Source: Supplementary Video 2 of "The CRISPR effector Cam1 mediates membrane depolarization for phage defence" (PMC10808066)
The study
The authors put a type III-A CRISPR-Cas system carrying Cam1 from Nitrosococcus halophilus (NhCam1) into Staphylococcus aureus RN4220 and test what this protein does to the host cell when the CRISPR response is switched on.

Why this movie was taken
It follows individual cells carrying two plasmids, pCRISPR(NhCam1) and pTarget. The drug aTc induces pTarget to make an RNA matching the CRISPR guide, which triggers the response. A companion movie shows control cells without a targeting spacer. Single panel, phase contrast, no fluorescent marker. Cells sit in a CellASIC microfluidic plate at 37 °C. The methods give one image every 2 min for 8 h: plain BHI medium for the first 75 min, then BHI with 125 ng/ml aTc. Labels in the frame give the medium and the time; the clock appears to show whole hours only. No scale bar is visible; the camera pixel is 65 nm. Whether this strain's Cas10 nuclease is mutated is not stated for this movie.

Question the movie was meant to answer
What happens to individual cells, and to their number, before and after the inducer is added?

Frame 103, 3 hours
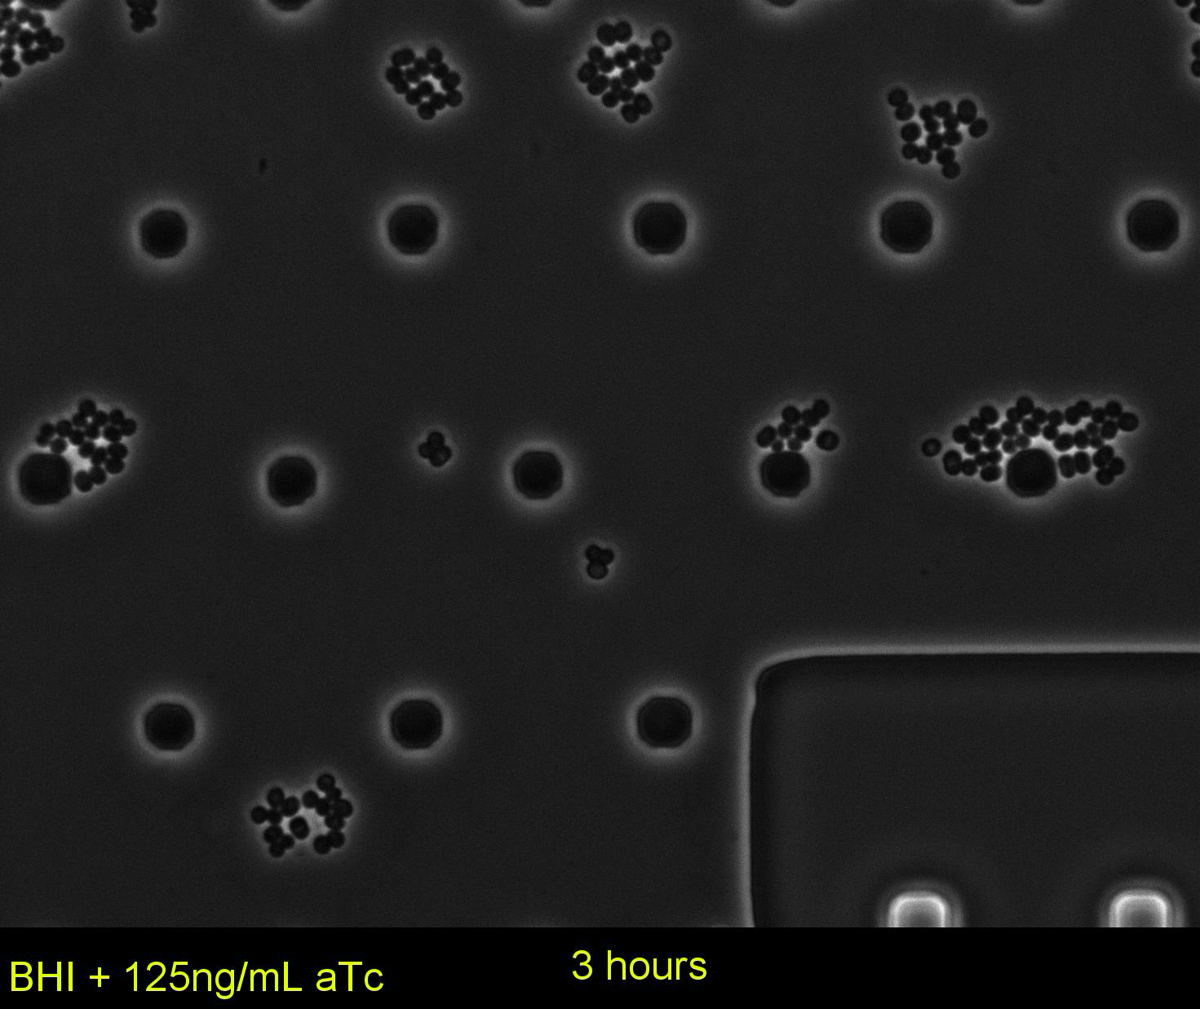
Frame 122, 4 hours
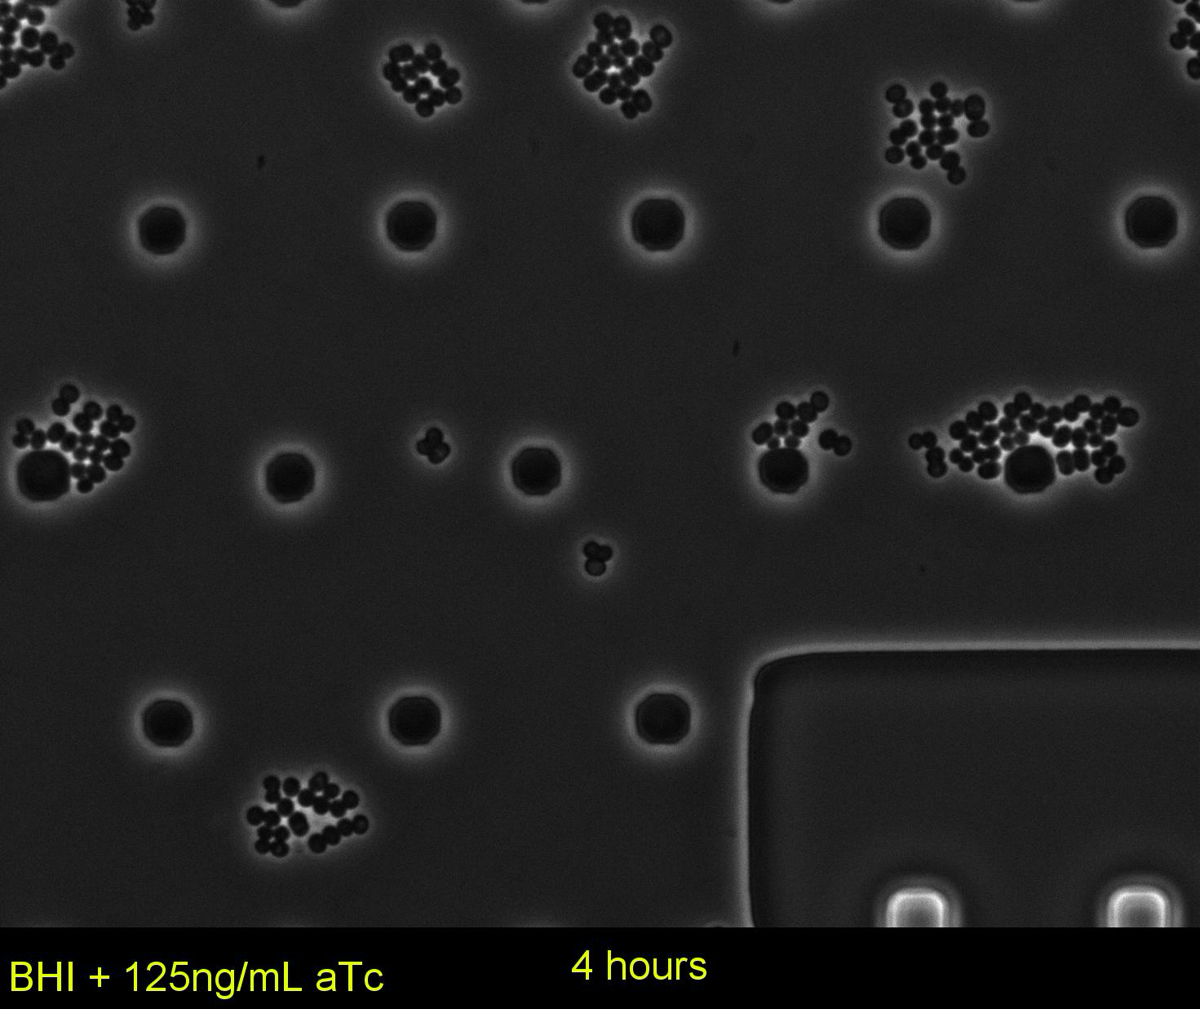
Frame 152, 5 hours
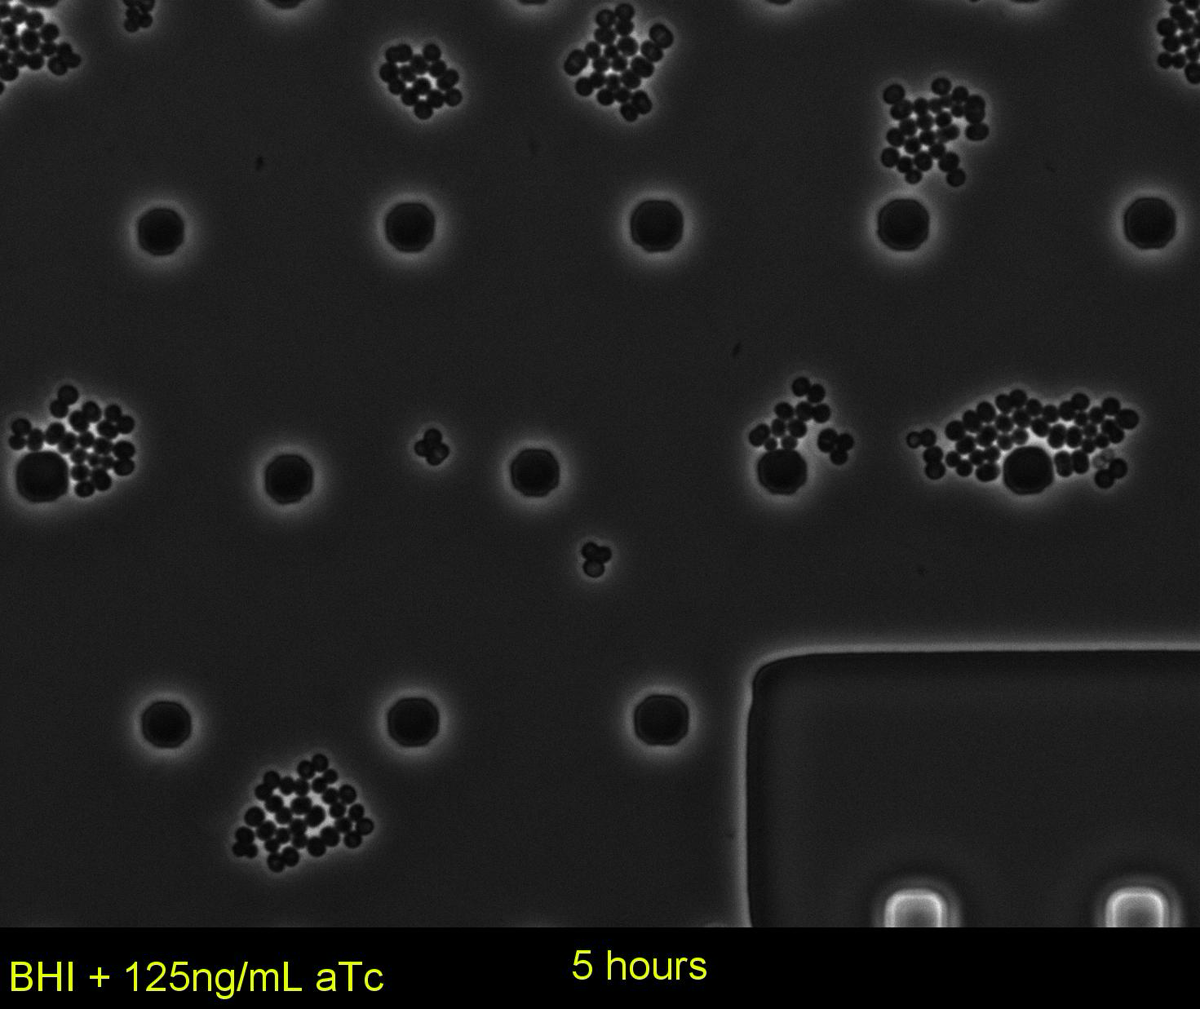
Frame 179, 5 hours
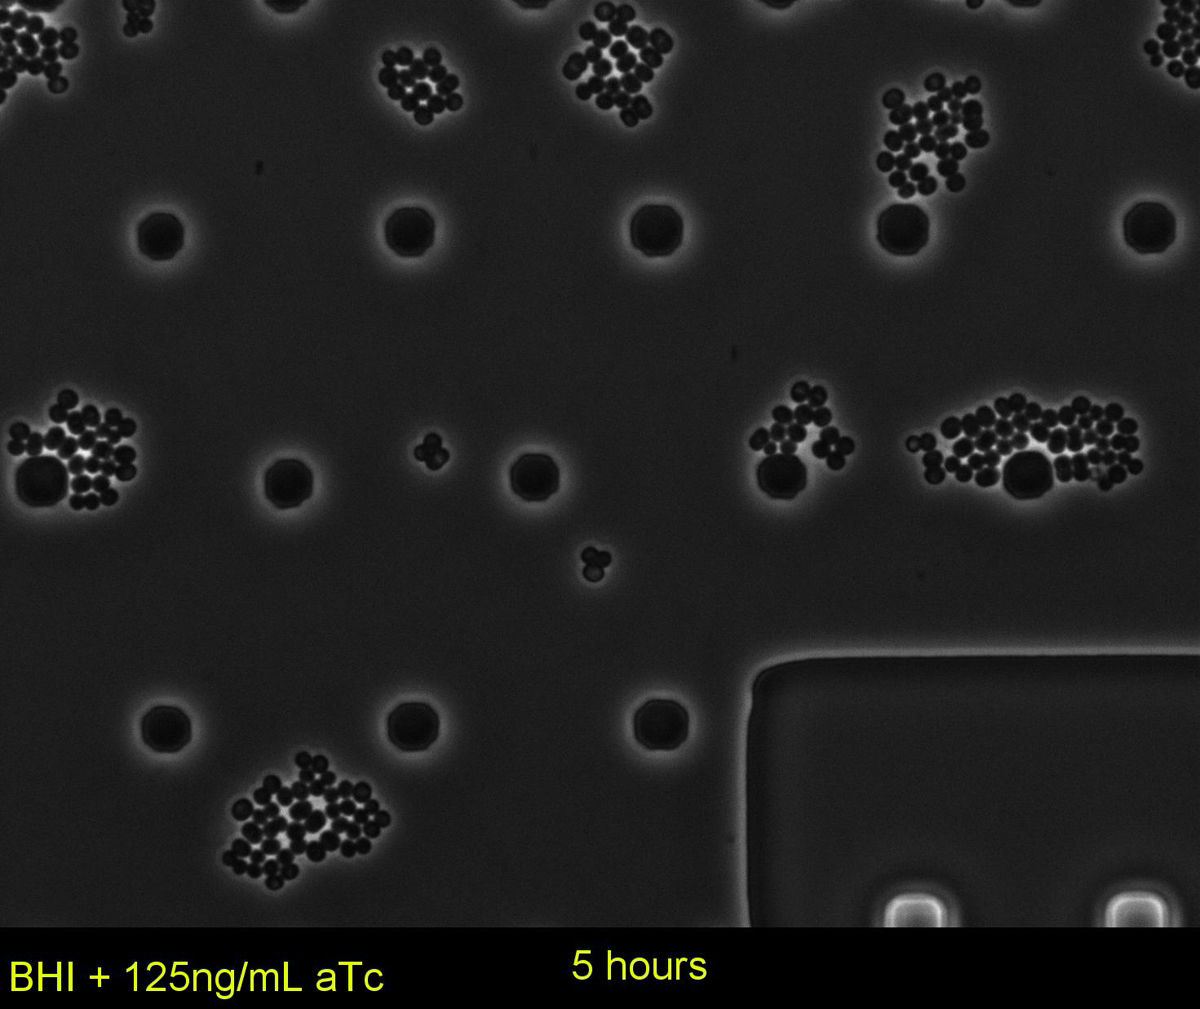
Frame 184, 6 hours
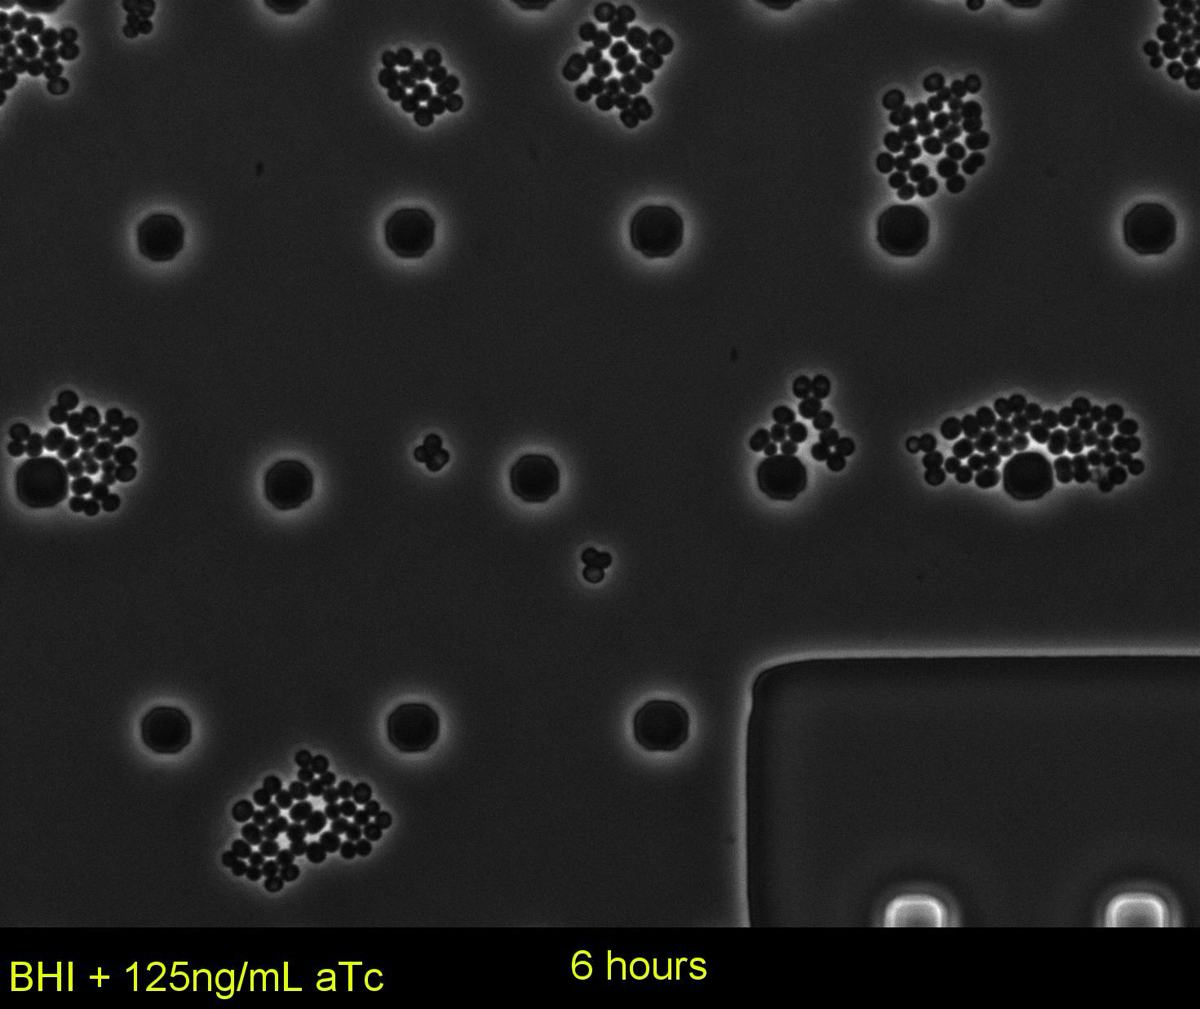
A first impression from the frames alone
One colony splits into a nearly frozen sector of large cocci and a dividing sector of small cocci. Seen: from about frame 124 to the end, the large round to oblong cocci on the tapering side keep almost the same number and arrangement. The other side fills with many smaller cocci that are still splitting in the last frames. Both sides touch the same pillar and receive the same medium and inducer, so diffusion of aTc or nutrients is a poor explanation. The first frame already shows separate small groups on the two sides, so the sectors probably follow founder lineages. Inference: the state (Cam1 active, or escaped) is inherited within a family and is not visibly passed to neighbours. Plasmid loss, mutation or inherited differences in target RNA or messenger could each cause it. Three of the four clear lyses are on the dividing side, so lysis is not simply the end point of the frozen cells.

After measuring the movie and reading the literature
Bacterial colony with stopped and still-dividing relatives
After a CRISPR defence was switched on, 20 of 21 bacteria on one side of a small colony stopped dividing while 7 of 18 on the other side went on, but descendants of one starting cell ended up in both states, so the state is not simply inherited by a whole family.

What cannot be tested comes first. The movie has no marker for Cam1, target RNA or plasmid, there is no replicate movie, and two founder groups are too few for a founder-level test. Everything below comes from one colony.

The colony does split. I registered, segmented and tracked it from frame 1. The two sides multiply about equally until frame 124, reaching 21 cells on the left and 18 on the right, although inducer is present by frame 41. Afterwards the left stays at 20-22 and the right reaches 32-33. One of 21 left cells divides in that time, against seven of 18 on the right. Two more right-hand cells lyse undivided and nine do not divide. Taken per cell the difference is significant, p = 0.015, but relatives are not independent. Counted by frame-61 clone it is 1 of 13 against 5 of 12, about p = 0.07. The size contrast appears after the split and is not a starting difference.

Each side descends from its own initial group, as the first reader proposed. But the state is not inherited by the whole family of a founder. One right-hand founder gives eight cells at frame 124, of which four never divide again and four do. Two sisters born at frames 40-41 also differ. The left side, 20 of 21 not dividing, would by itself suit a family-wide state.

Recent sisters more often agree: 7 of 8 identified right-hand pairs, against 3.0 expected (P = 0.004; 6 of 8 and P = 0.03 if one uncertain cell differs). The pairs were chosen by eye and sisters are also neighbours, so short memory and local effects are not separated. Plasmid damage remains possible, since such plasmids were sequenced and the most active pair is not clearly slower than the control.

The no-spacer control shows no frozen sector by eye. Two other colonies in the movie mix frozen and dividing cells.

The paper reports slow growth, temporary or permanent arrest and escapers, and its flow cytometry shows two membrane-potential populations after aTc, so uneven response is already visible in print. Lineage-clustered arrest is known in E. coli, and sister correlation in type I CRISPR. What is left is a single, modest example with a type III effector, cause untested. At least three right-hand lysis events sit beside the paper's statement that arrest does not end in lysis.

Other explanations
1. Plasmid damage or loss in part of the right group, about 0.2. For: deleted pCRISPR plasmids were sequenced from colonies after aTc (Extended Data Fig. 1d,e); the active pair born at frame 98 makes four cells by frame 136. That early pace is compatible with the control's rate of about 69 min per doubling (approximate area measure). Against: the right group as a whole then slows, and escapers are below 10% of colonies. Not excluded; could be tested only by recovering cells.

2. Position, crowding or flow, about 0.12. For: several dividing cells lie at the free rim, and cells near the pillar are frozen in the x 780 colony; sisters are also neighbours. Against: the exposed left tip is frozen, and frozen and dividing cells touch. No quantitative position test was run.

3. State fixed in each founder and kept by its whole family, about 0.05. For: 20 of 21 left cells do not divide. Against: 4 frozen and 4 dividing cells from one right founder.

4. Tracking artefact, about 0.03 for the left/right count difference, which is clear by eye. Individual automatic clone labels were sometimes wrong.

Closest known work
Nearest: PMC6122811 (opened). E. coli microcolonies under perfusion: growth arrest depends on lineage and related cells arrest in clusters, with a toxin-threshold model. Same: arrest clustered among relatives in a microcolony. Differs: species and trigger (lactose stress; simulated toxin). Left as new: one example with a type III CRISPR effector in S. aureus.

PMC10561596 (opened): type I CRISPR in E. coli; sisters clear plasmid in the same cycle more often than chance, most priming subtrees vary widely. Same: sister correlation with wider mixing. Differs: plasmid clearance, not effector arrest.

PMC11708336 (opened): S. aureus type III-A with Csm6; about half of sorted arrested cells regrow. Same: unequal recovery of single cells. Differs: phage, Csm6, no lineage.

PMC11995694 (search abstract only): heterogeneous colony growth with type IV-A1 CRISPR.

Six searches showed no lineage study of a type III effector's arrest.

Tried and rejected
Segmentations in checks failed on the pillar halo or split cells. Automatic clone labels had errors; my first report followed one of them and placed the most active pair in the outer group. Frame-by-frame viewing moves that pair to the founder at (1059,450), changing its result from 4 frozen and 2 dividing to 4 and 4. The clone-level test then loses significance. The claim that active cells are clearly slower than controls is withdrawn, because the most active pair is not. Frame-1 counts in a check include noise. The dark-area measure in a check was unstable; only its texture measure was used.

